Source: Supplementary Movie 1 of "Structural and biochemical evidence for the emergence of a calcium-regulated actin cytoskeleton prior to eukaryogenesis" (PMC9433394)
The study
The authors purify two-domain gelsolins (2DGels) from Asgard archaea and test what they do to eukaryotic actin, with and without calcium. Eukaryotic gelsolins are calcium-controlled proteins that act on actin filaments.

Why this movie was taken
It is the direct visual test of one of these proteins, Loki2DGel, from Lokiarchaeota. There are no cells: purified skeletal muscle actin (0.6 µM, 12% labelled with Alexa488; rabbit or chicken, not specified for this assay) was polymerised for 10-20 min, then 32 µM Loki2DGel was added. White lines are actin filaments, imaged by TIRF microscopy near the glass; Loki2DGel itself is not labelled. The buffer contains methylcellulose, a crowding agent. Left panel: 1 mM EGTA, which removes free calcium. Right panel: 1 mM calcium chloride. Images were taken every 15 s. No clock or scale bar is visible in the frames supplied, some movie frames are repeats, and the exact moment of protein addition is not marked.

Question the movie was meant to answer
How do actin filaments behave in the presence of Loki2DGel, and does this differ with and without calcium?

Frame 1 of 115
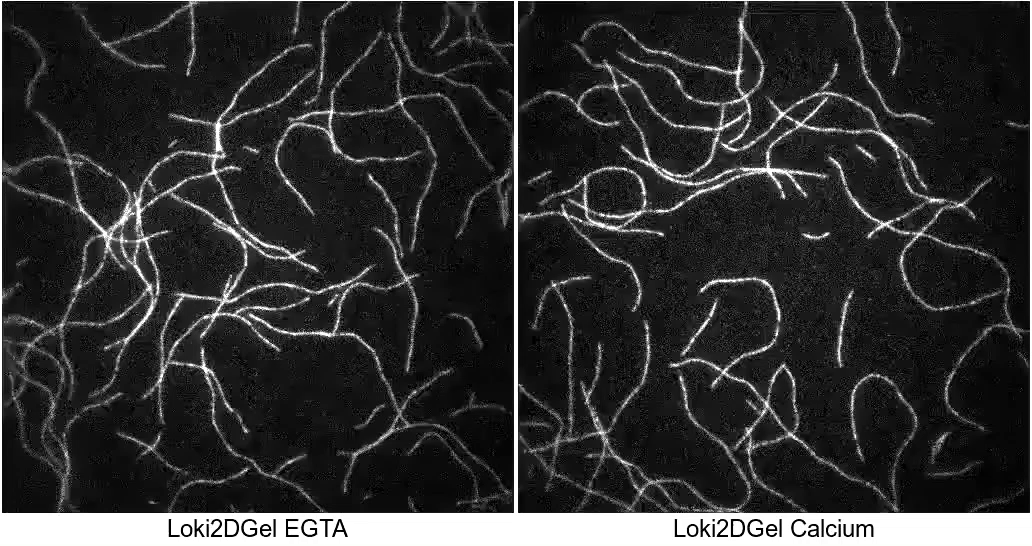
Each line is an actin filament, a polar polymer of purified muscle actin with no cell around it. Under conditions like these, ATP-actin normally adds mainly at the fast barbed end, and 0.6 µM is well above that end's critical concentration (about 0.1 µM), so uncapped filaments should elongate until free monomer runs down. Methylcellulose holds them near the glass, where they can still bend and slide, and its crowding can also press neighbours together.

Eukaryotic gelsolins, once calcium opens them, bind along a filament, sever it and cap the new barbed end. The movie asks whether unlabelled Loki2DGel, at roughly fifty times the actin concentration, does anything similar, and whether calcium matters. Severing should open gaps within filaments, capping should stop growth, monomer sequestration should shrink ends, and bundling should merge filaments into thicker, brighter cables.

For now both populations look well polymerised and broadly alike: long, smoothly curved, mostly single filaments with a few short ones. Brighter stretches occur where filaments cross or run side by side, including in the calcium close-up, which probably reflects overlap or crowding. Neither panel shows widespread fragmentation. One frame cannot reveal growth, and since addition is unmarked, Loki2DGel may or may not already be present.

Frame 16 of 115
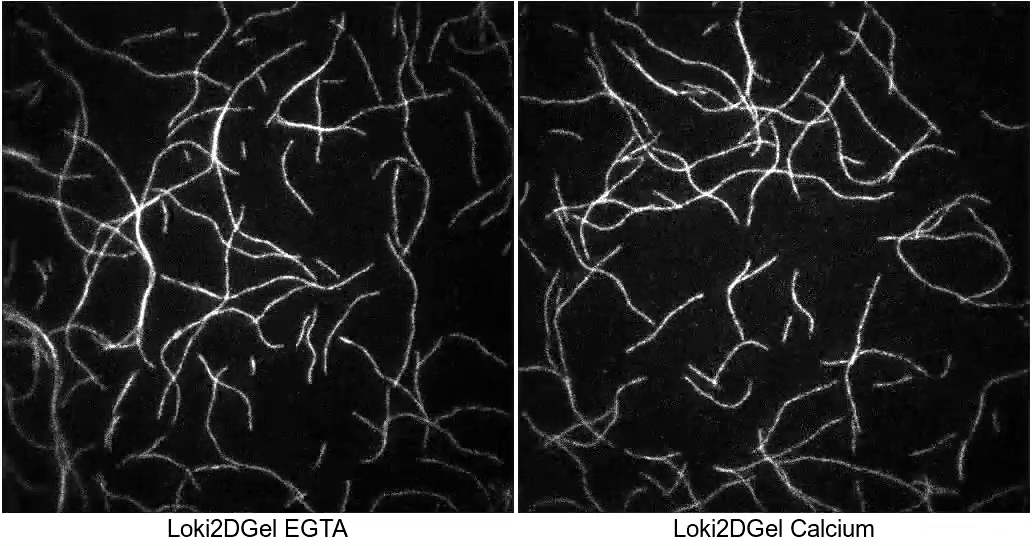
Filaments are now breaking in both conditions, and in EGTA some are also gathering into cables. The clearest break is in calcium: a long hooked filament bends into a nearly closed loop, a short free filament briefly lies across its sharp bend, and it then parts there, leaving two pieces that drift away from each other. The upper piece soon parts again. Both populations now include more short, separate pieces, notably among the lower central EGTA filaments, so breakage does not appear to require calcium. Severing by Loki2DGel would explain this, but bending stress or light damage could also snap filaments, and no protein-free control is shown.

Growth is slow and uneven. One isolated longer calcium filament lengthens by roughly 15% over the first two minutes or so, whereas a short free one keeps the same length throughout. Some ends therefore still seem to add actin while others are stalled, as capping or low free monomer would produce.

In EGTA, neighbouring filaments merge into two persistently thicker, brighter cables. Calcium filaments still mostly cross and separate. Loki2DGel may be crosslinking the EGTA filaments, but methylcellulose crowding and their initial closeness remain alternatives.

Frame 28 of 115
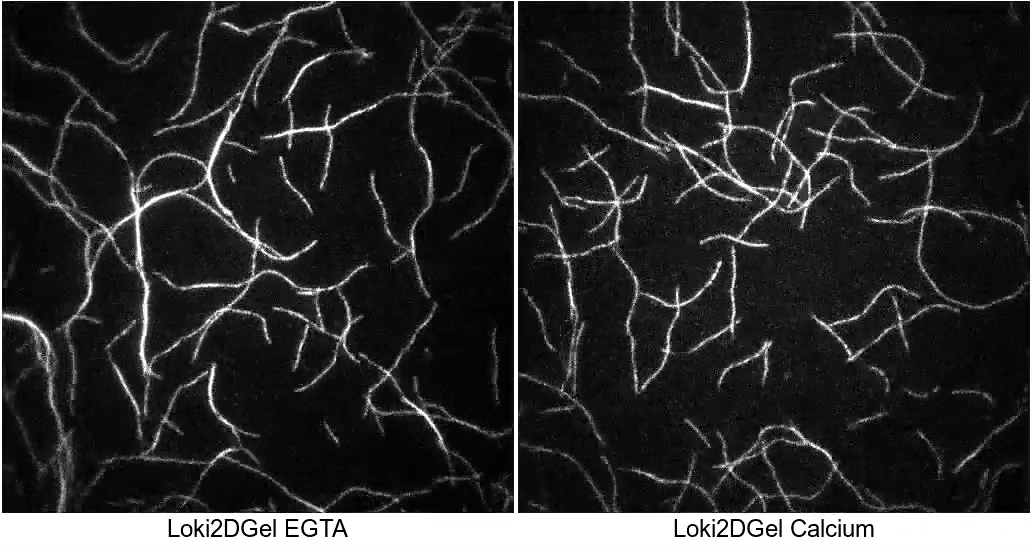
The EGTA filaments are consolidating into a fairly stable network, while the calcium filaments stay mobile and mostly single. In EGTA, the two central cables persist, the cable at the left edge becomes brighter and more compact, and several thin filaments at lower right draw together into another thick strand. Such lasting side-by-side contact favours bundling over chance overlap. Methylcellulose is present in both conditions, so crowding alone does not readily explain the difference, though local filament density or surface attachment could contribute. Loki2DGel crosslinking remains a guess.

In calcium, several filaments line up in parallel on the left, then splay apart again, so their contacts are weak or brief. A bright straight stretch near the top may be a pair starting to align.

Fragmentation continues slowly in both: the long filament at right in EGTA appears to part, and calcium gains short pieces at lower right. This is far from the rapid, wholesale severing expected of fully active eukaryotic gelsolin. Free filaments still show no clear elongation.

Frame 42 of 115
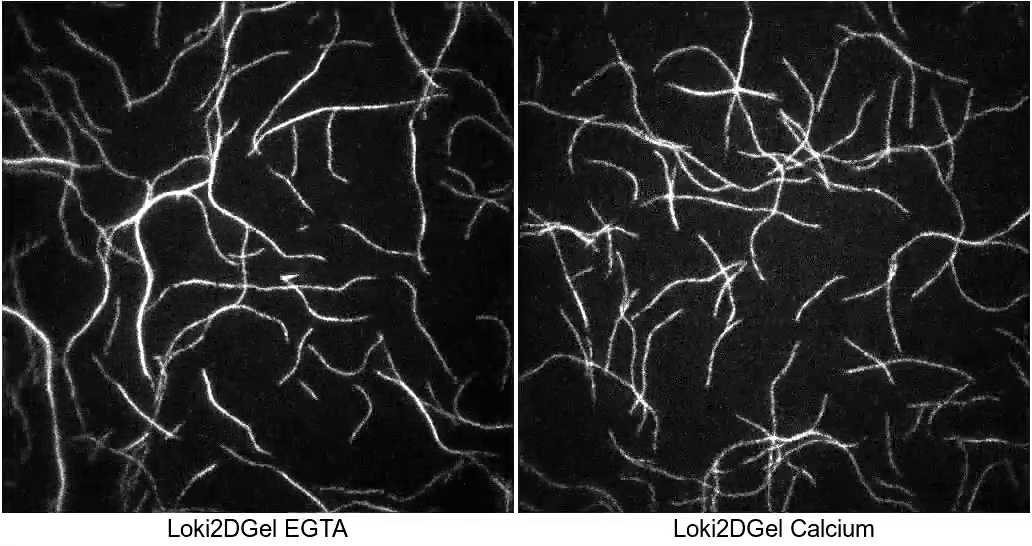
The EGTA filaments are zipping further into a branched network. The two central cables, which crossed at the start, now merge along a shared stretch and part at Y-shaped junctions, as expected when side-by-side attraction outweighs the cost of bending filaments. The left-edge cable also holds its place, probably because thick, multi-filament cables diffuse slowly. Loki2DGel crosslinking fits, though crowding could help.

The calcium filaments still rearrange almost completely, but some now hold together at points. One crossing near the top persists while its arms swing, and star-like clusters form at lower centre and left. This softens my earlier view that calcium contacts are all weak or brief. In contrast, a group of short filaments that briefly lines up at right scatters again, so sideways bundling remains weak there.

Short filaments remain common in calcium, but their mixing makes individual breaks hard to confirm. Neither population shows rapid severing or clear elongation.

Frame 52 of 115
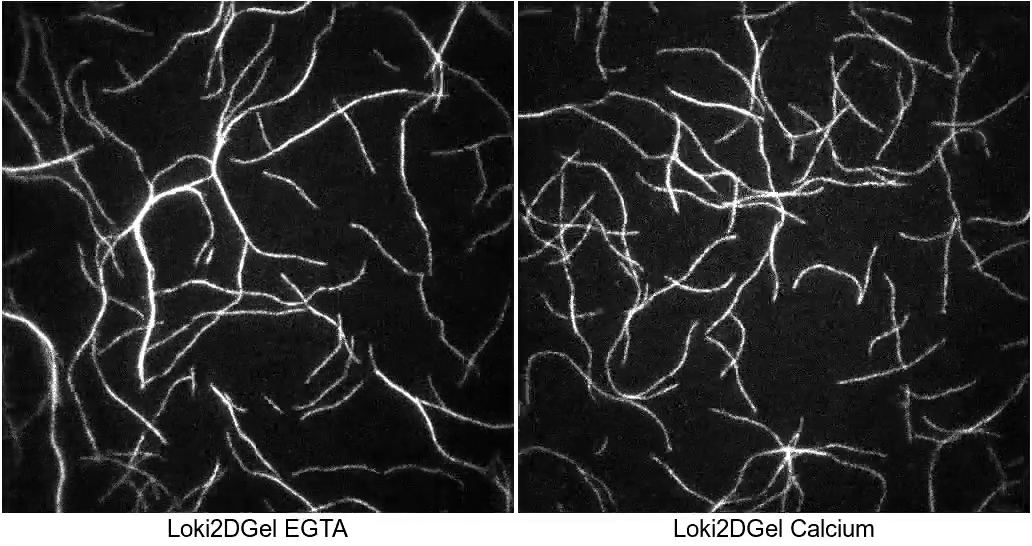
The EGTA network is now holding its architecture while filaments at its edges dock and let go. The thick central cables and their Y-junctions barely move. Several thin filaments above the upper junction draw together into a fan, as expected if they zip from a shared contact point. One bright strand to its right swings in, meets the junction, then separates by a small gap. Single contacts therefore look reversible, whereas the many contacts along a cable probably hold it together.

The calcium filaments remain mobile, but their contacts are lasting longer. The star-like cluster at lower centre persists while its arms rearrange, and several filaments converge on a brighter shared stretch near the middle. The upper crossing shifts toward one strand's end, suggesting sliding or rebinding rather than a rigid link. Weak crosslinking by Loki2DGel could explain both conditions, with calcium reducing or delaying stable bundling, but crowding remains possible.

No clear new severing or sustained elongation appears.

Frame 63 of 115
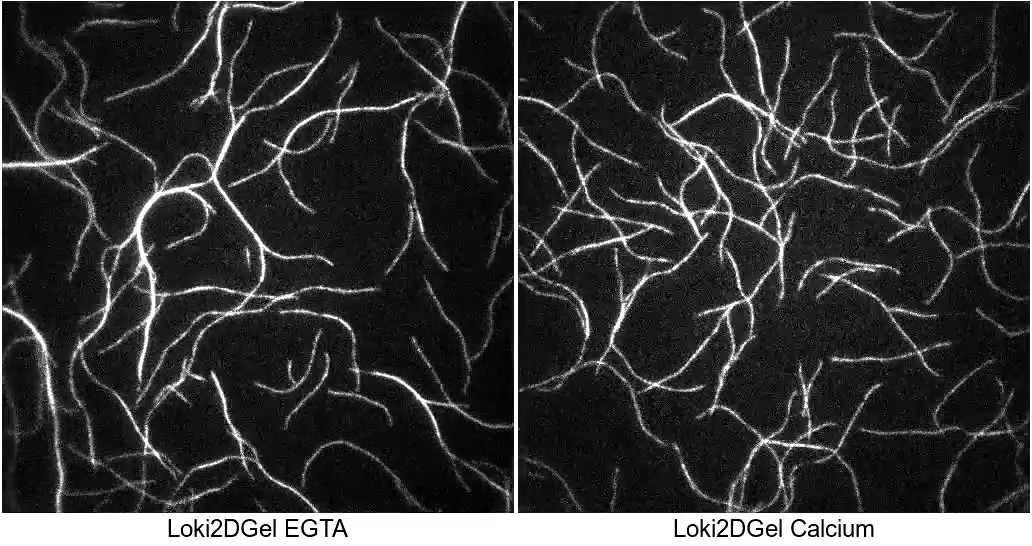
The EGTA network is tightening by zipping, while the calcium filaments form a looser, constantly rewired mesh. In EGTA, the fan above the upper junction closes into one thick stem, moving its fork outward along the arms. The central and left-edge cables stay put, while a thin filament attached to the central cable curls freely, so bound regions are held while unbound lengths still fluctuate.

In calcium, contacts now link many filaments without locking them together. Several near the middle gather into a bright shared strand, then partly splay apart, while a nearby Y-shaped contact persists as its arms shift. The lower star spreads into two nodes joined by a bright stretch. This probably reflects weak, reversible attraction, through Loki2DGel or crowding, with too few lasting contacts to build thick cables. Calcium therefore seems to weaken or delay bundling rather than abolish it.

More calcium filaments appear near the glass, but recruitment or growth could explain that. No widespread severing is visible.

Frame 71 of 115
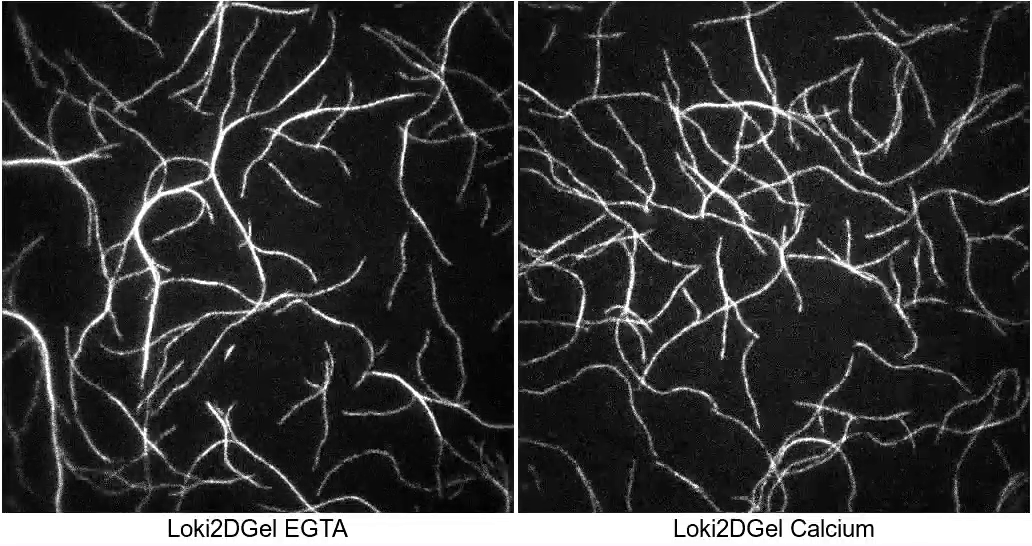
The EGTA network is testing new connections around a fixed core, while calcium filaments now hold contacts long enough to form a connected mesh. In EGTA, the bright strand from the top edge, which had ended just short of the upper junction, meets its stem at a bright contact, lies against it for under a minute, then lets go, leaving its end frayed into thin filaments. Even a multi-filament strand can therefore release when it is held only by its tip. Below, thin filaments converge where the descending cable ends, while the thick central and left-edge cables barely move.

In calcium, a bright shared strand near the top survives as its ends shift and it bows, so this bundle is held together yet still flexible. The Y-shaped contact near the middle also persists, and several filaments to its right gather into a strand that links to it. The lower star, however, loses its straight link. Calcium therefore permits lasting contacts here, with less consolidation than in EGTA; weak Loki2DGel crosslinking or crowding could explain them.

At right in EGTA, filaments briefly overlap end to end and then separate, so such gaps are not reliable evidence of severing.

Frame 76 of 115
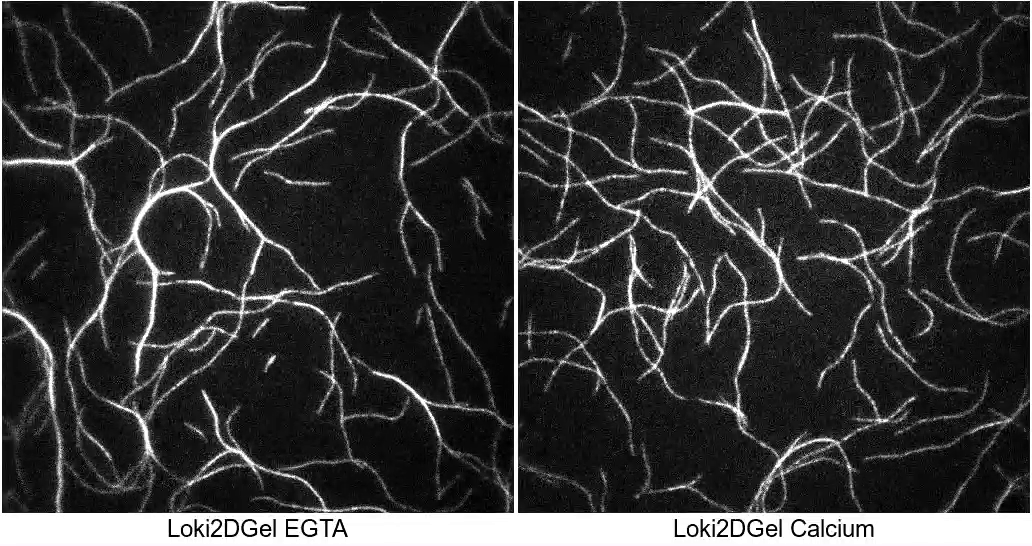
The calcium mesh is still exchanging partners around a few durable contacts, while the EGTA network remodels only at its edges. In calcium, the Y-shaped contact near the middle persists throughout, but the strand linked to its right side detaches early, so that connection was temporary. Filaments to its upper left then gather at a bright node and partly zip into a strand reaching the Y. The lower star has dispersed, while the upper shared strand survives. Contacts thus have very different lifetimes, probably because longer overlaps or more filaments offer more binding sites.

In EGTA, the central and left-edge cables barely move, while the strand from the top edge stays off the upper stem, its end split into two thin filaments. A long filament to the right of the stem appears to peel away, whereas filaments near the lower left condense into a brighter curved strand. Loki2DGel crosslinking and crowding remain possible causes; calcium still permits association but less consolidation here. Neither population shows clear net growth or a burst of severing.

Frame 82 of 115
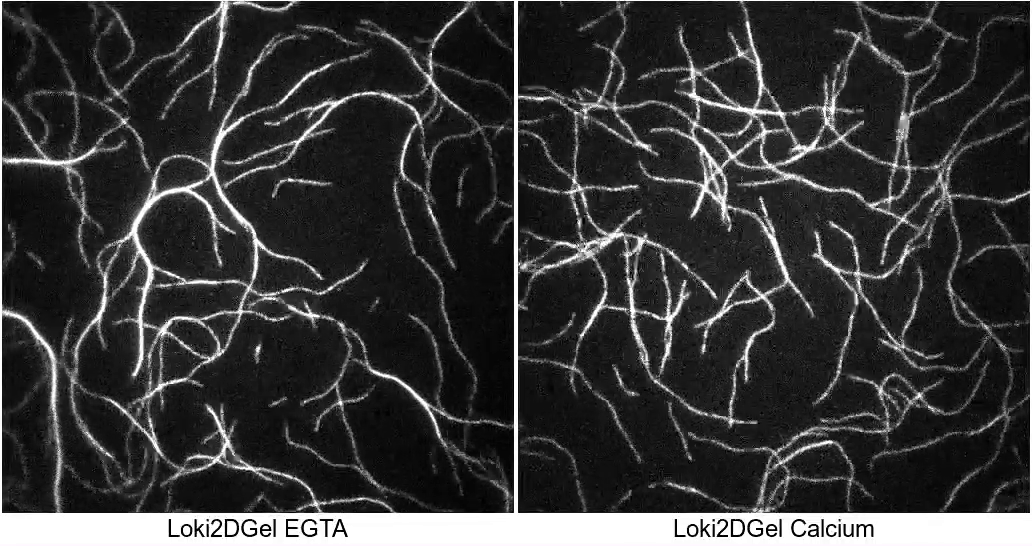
The EGTA network is extending its side-by-side contacts outward, while calcium filaments keep forming links and losing them. In EGTA, the arched strand at upper right meets the neighbouring descending strand, then aligns with it into one long, smooth path, as expected when a crossing zips into side-by-side contact. The thick central and left-edge cables hold, and the cable descending from the upper junction looks smoother. Thinner contacts are less secure: the strand from the top edge touches the upper stem again and quickly releases, and the curved strand I described condensing at lower left has opened, so that consolidation was temporary.

In calcium, filaments at the central node first zip toward the upper shared strand, then splay into a crossing and lose their link to the Y-shaped contact below. The Y and the upper strand survive, and new clusters gather at the left edge and right. Separation of touching filaments explains these gaps without severing. Weaker or fewer Loki2DGel crosslinks in calcium would fit, but differences in density, surface attachment or crowding remain possible. Net growth is still not apparent in either condition.

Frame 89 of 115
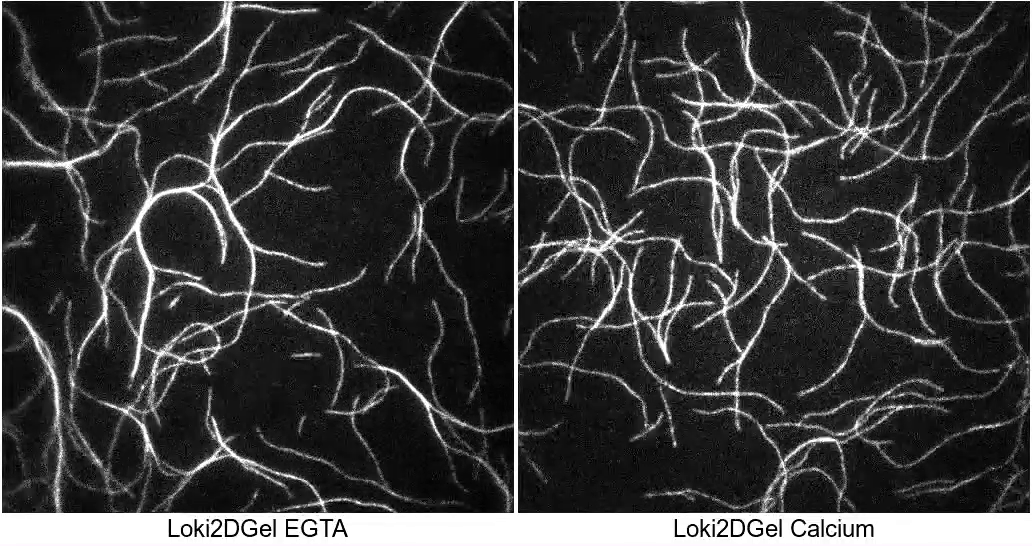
The calcium filaments are now organising around several lasting multi-filament nodes, while the EGTA core stays fixed. In calcium, the former Y-shaped contact near the middle gathers more arms into a star and holds its place as those arms swing. A second star persists at upper right, and the left-edge cluster opens into radiating arms. Node-like contacts therefore outlast most side-by-side ones here: filaments below the upper shared strand zip into a compact bright bundle, then partly splay. That strand bends sharply at one end and straightens again, so it remains flexible.

In EGTA, the lower-centre tangle condenses into a cleaner three-armed junction with thicker arms, and thin filaments gather around a nearby curled loop. The long path I described at upper right has come apart, so that alignment was temporary.

Calcium thus seems to shift association from cables toward loose nodes, probably through weaker Loki2DGel crosslinking, though crowding and filament density remain possible. No severing burst or sustained growth is evident.

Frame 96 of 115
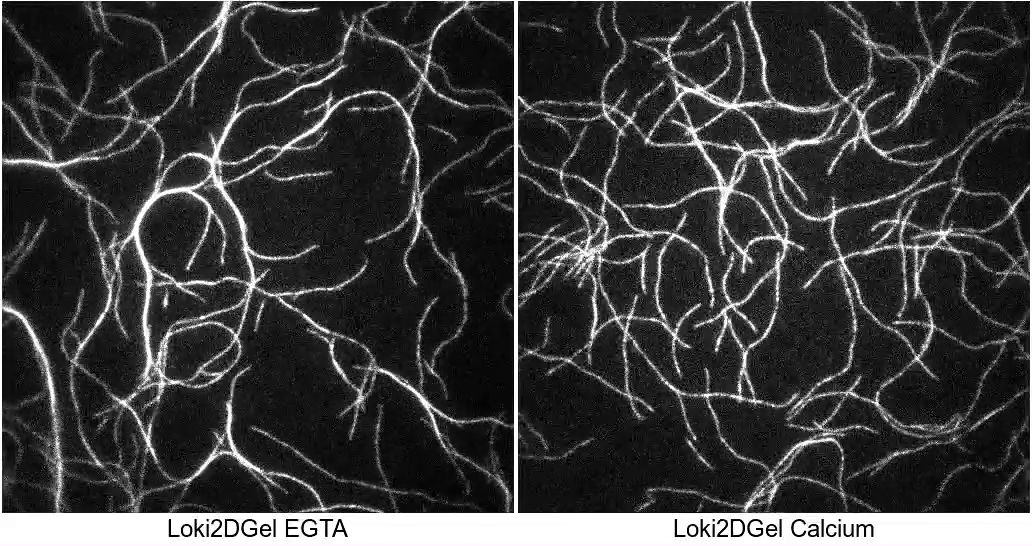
The EGTA network is adding and re-forming links around its fixed core, while the calcium filaments keep exchanging partners. In EGTA, crossing filaments below the central cable gather into a compact junction that connects the core with the lower-right cable. The arched strand at upper right realigns with its descending neighbour, restoring the path that had come apart, and the lower-centre junction keeps its three arms. Filaments held close by the network probably rebind easily after letting go.

In calcium, the compact bundle below the upper shared strand opens from its lower end, leaving a bright node with splayed arms. The upper-right star disperses and the middle star loses its convergence, so I overstated how lasting these nodes were. The left-edge cluster persists, alternating between nearly parallel and splayed filaments.

These differences fit more stable Loki2DGel crosslinking in EGTA, although crowding and filament density remain possible contributors. Neither condition shows a severing burst or clear elongation.

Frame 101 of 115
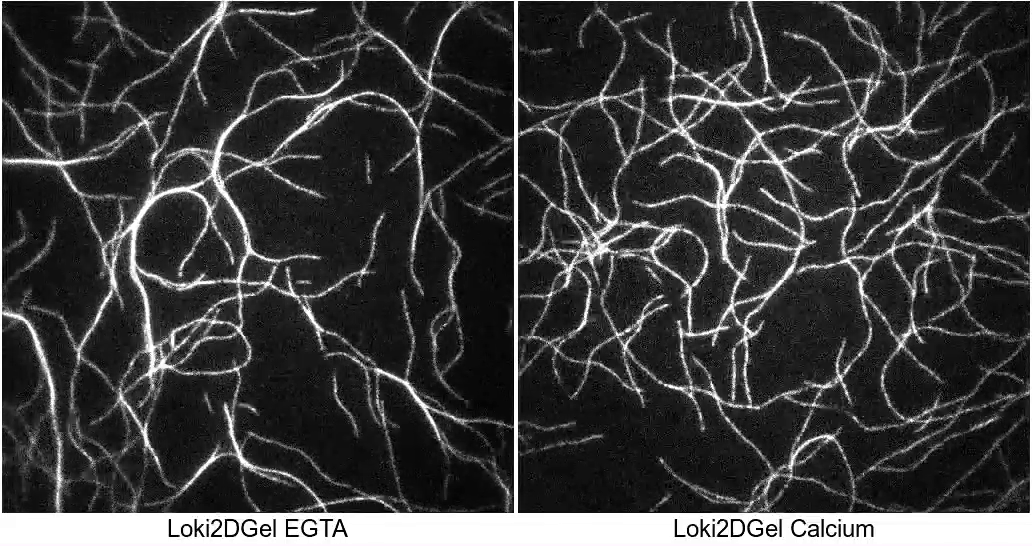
The EGTA filaments keep their bundled core but lose one of its newer side connections. The compact junction below the central cable opens, and the strand running from it to the lower-right cable pulls away and then splits into separate lengths. That link was therefore temporary; letting go at filament ends explains the gaps, although a break cannot be excluded. The upper stem and the cable descending from it meanwhile form a smoother, continuous path, and the left-edge and central cables hold.

In calcium, the splayed filaments at the central node zip into a bright Y with a compact stem, whose lower end briefly meets a curved filament. The stem then partly reopens into parallel filaments and that contact is lost. The left-edge cluster persists and the upper shared strand survives but looks looser, so calcium still permits bundling in short bouts.

Both conditions probably share reversible attraction, with Loki2DGel or crowding as the source, and stability where contacts are many. No severing burst or clear growth appears.

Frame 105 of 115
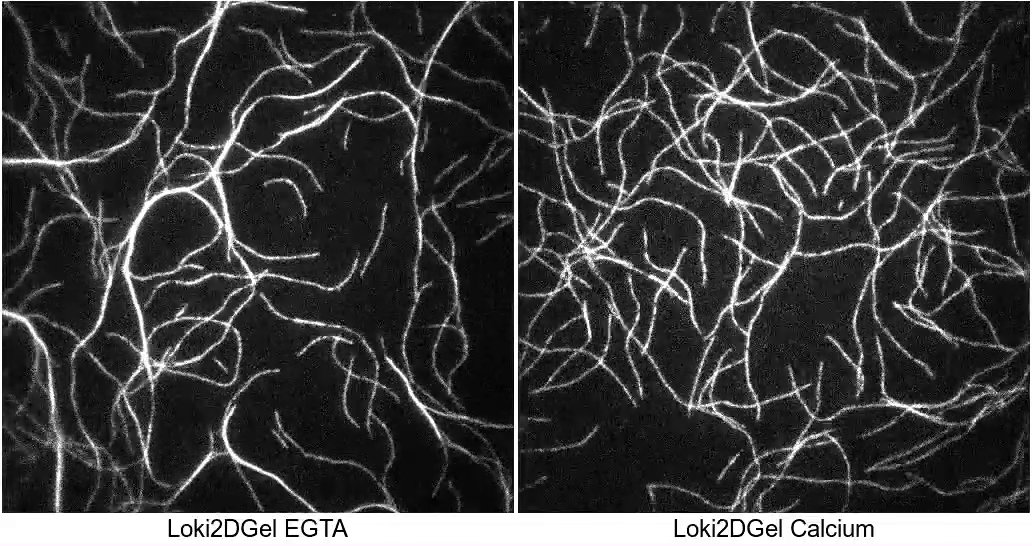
The EGTA core is making a contact between two of its cables, while the calcium filaments switch a contact from bundle to star. In EGTA, the flexible arm curling from the central cable swings across and touches the descending cable, while its tail meets a strand curling from the left side of the core, closing a ring. The same arm met this cable earlier in the movie and let go, so the contact may not last. Below it, filaments gather again at a compact junction, and one arm stretches back toward the lower-right cable, so the link that opened earlier is partly rebuilt. The arched strand stays aligned with its descending neighbour, but its inner end appears to separate from the upper stem.

In calcium, the parallel filaments at the central node first zip into a compact stem, then splay into a bright star. The node survives although its side-by-side overlap does not, suggesting that crossing filaments can pivot about a shared contact. A nearby Y-shaped junction holds as its branches rearrange.

Crosslinking by Loki2DGel that is weaker in calcium remains plausible; crowding may contribute. Neither condition shows clear severing or net growth.

